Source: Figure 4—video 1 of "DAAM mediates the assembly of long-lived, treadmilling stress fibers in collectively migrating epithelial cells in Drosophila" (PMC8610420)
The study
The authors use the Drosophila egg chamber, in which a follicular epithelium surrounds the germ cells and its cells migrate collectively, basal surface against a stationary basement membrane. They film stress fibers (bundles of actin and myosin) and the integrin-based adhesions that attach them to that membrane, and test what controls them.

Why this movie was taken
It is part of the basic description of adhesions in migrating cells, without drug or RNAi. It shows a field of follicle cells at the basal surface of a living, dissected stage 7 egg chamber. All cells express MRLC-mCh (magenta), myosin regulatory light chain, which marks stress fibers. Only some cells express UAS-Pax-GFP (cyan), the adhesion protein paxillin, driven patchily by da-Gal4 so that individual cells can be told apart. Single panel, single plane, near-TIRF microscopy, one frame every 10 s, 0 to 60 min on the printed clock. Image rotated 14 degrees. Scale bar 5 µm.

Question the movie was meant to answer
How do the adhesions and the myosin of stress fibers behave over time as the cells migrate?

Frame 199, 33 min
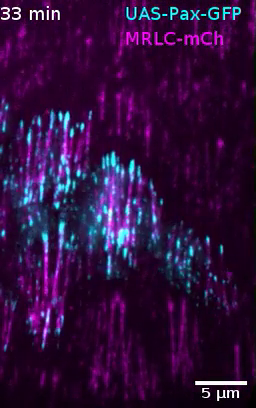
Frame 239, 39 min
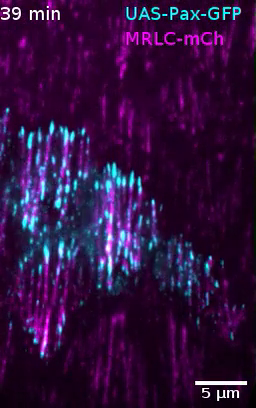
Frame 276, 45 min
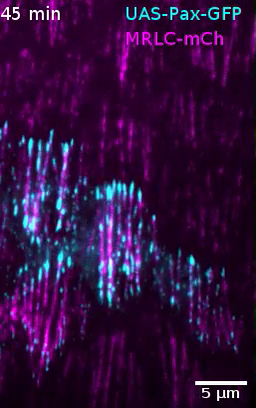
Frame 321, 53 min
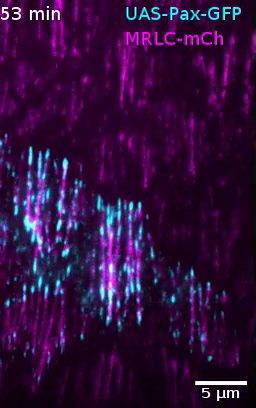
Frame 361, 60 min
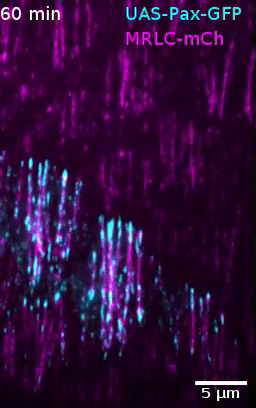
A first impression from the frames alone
An internal adhesion strengthens late, is overtaken by the rear row, then starts to slide as a rear anchor. Seen: an almost stationary internal paxillin cluster brightens from about 36 min, forms one row with the trailing adhesions by 45 min, then moves forward 1.5-2 µm with them by 53 min. An anchor in the small cell creeps about 1 µm from 23 to 48 min, then slides more than 2 µm. Other internal adhesions (central cell, 10-12 and 28-33 min) fade instead. Established: adhesions can strengthen under tension. Inference: rear anchors are partly inherited. The switch from held to sliding may occur when an adhesion becomes the terminal load-bearing site and is no longer pulled from both sides.

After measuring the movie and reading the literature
Some rear anchors are inherited internal adhesions
In a migrating fly egg-chamber cell, one attachment point inside a stress fiber brightened, replaced the fading rear anchor and slid forward; the paper already reports that route, and in this movie most such slides did not start at the moment the attachment became the last one.

The cause of the slide is untested: force was not measured, no fiber was cut, and 0 of 3 other movies resolve a conversion. What follows is from one movie.

Follicle cells crawl on stress fibers that gain adhesions at the front and lose them at the rear. The first reader saw an internal paxillin spot strengthen, join the rear row and slide, and proposed that becoming the last attachment starts the slide.

The described sequence is real in one adhesion. It is one continuous spot from about frame 120 to 289, creeping at 0.07 µm/min and then moving at 0.14 µm/min from frame 238. It more than doubled in brightness, starting near frame 131, earlier than claimed. The rear adhesion behind it faded in place and was gone by about frame 270, so the old anchor was replaced and did not slide through. Travel was 1.3 µm by frame 289, less than claimed; then a neighboring slider merged, the spot dispersed and adhesions ahead took the rear. The small cell's anchor crept about 1 µm and slid about 2.5 µm from frame 299, but dimmed.

How general is it? By automatic tracking, 16 of 56 internal adhesions with a known end took over as rearmost; of 25 that became rearmost by the end, only 9 brightened. Strengthening is therefore mainly a feature of the central cell (5 of 6).

The trigger is not supported as a rule. Eleven of the 25 sped up clearly: 6 more than 2 min before the last adhesion behind was lost, 2 more than 2 min after, 3 within 2 min. At matched distance, terminal and internal adhesions did not differ between tracks, but that test is weak, and two results lean the other way: 6 of 7 tracks were faster when terminal at 3-6 µm, and several bins do so under other definitions.

What holds better is position. Forward speed falls with distance from the rear in 52 of 55 central-cell tracks, 44 of 56 in the right region and, more weakly, 104 of 150 in the upper-left. I infer that adhesions ride a shortening fiber. For the central adhesion, the step falls during fading of the adhesion behind it, so load transfer stays open for that one event.

The paper already says sliding adhesions can arise from stationary ones, 80% arising de novo, and that sliders subsume stationary adhesions. Figure 4A is a kymograph of this very cell and shows such a trace unlabelled. New here are only the timing and the graded speed. The finding is a good example of reported behavior with an unsupported trigger, and scores low.

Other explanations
1) Old slider passed through and the internal adhesion vanished: the same-lane rear adhesion faded behind a persistent gap and the spot is continuous; about 7%. 2) Lateral merging explains the growth and slide: merging is seen at f271-289, but brightening (from about f131) and the speed step (f238) precede it; about 10% as the whole cause, and it does contribute late. 3) Switch on becoming terminal: 3 of 11 speed-ups coincide within 2 min, and track 233 fits it well (0.028 to 0.367 µm/min, 2 min after); 8 of 11 do not. Track 70 sped up while the adhesion behind was fading, so partial load transfer is open for that event. 4) Drift, focus or bleaching: front and rear adhesions move in opposite directions and mean field GFP was flat over f221-281; saturation and compression limit brightness claims. 5) Detachment under the advancing rear: fits the small-cell anchor, which dims as it slides; untested.

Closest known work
Nearest: PMC8610420 (source, opened): same cell; reports stationary-to-sliding conversion, merging and the balanced-force idea. Left over here: timing of conversion against loss of the adhesion behind, and graded speed instead of two mostly distinct classes. PMC8007706 (opened at passages on sliding): integrin beta3 mutant adhesions slide inward when paxillin coupling is weak and stop when it is restored; links sliding to anchorage, but in cultured fibroblasts and without hand-over. PMC6639384 (opened at passages): states that sliding is common in migrating and stationary cells; no hand-over. Classic rear-sliding reports cited by the source (Laukaitis 2001, Ballestrem 2001, Smilenov 1999, Rid 2005) were not read; title searches for the first two did not return them.

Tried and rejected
Column kymographs mix neighboring fibers, so spots were tracked in x and y. Other lane widths (1.8, 4 px) and edge thresholds (25, 60) keep the speed gradient but give no stable terminal-versus-internal answer, several bins leaning toward faster terminal adhesions. Hinge fits: a smooth curve was better for 4 of 7 further tracks (229, 304, 277, 340), a hinge for 3 (371, 309, 174), so an abrupt step is not general. Against my reading: 6 of 7 tracks faster when terminal at 3-6 µm; 3 of 11 speed-ups coincide with becoming last; gradient weaker in the upper-left region, which holds parts of more than one cell and has a rough edge estimate. 14 of 25 rearmost adhesions showed no speed-up of 0.05 µm/min, which also weakens any hand-over-then-slide rule. Red-channel crops were too affected by chroma compression to read myosin.

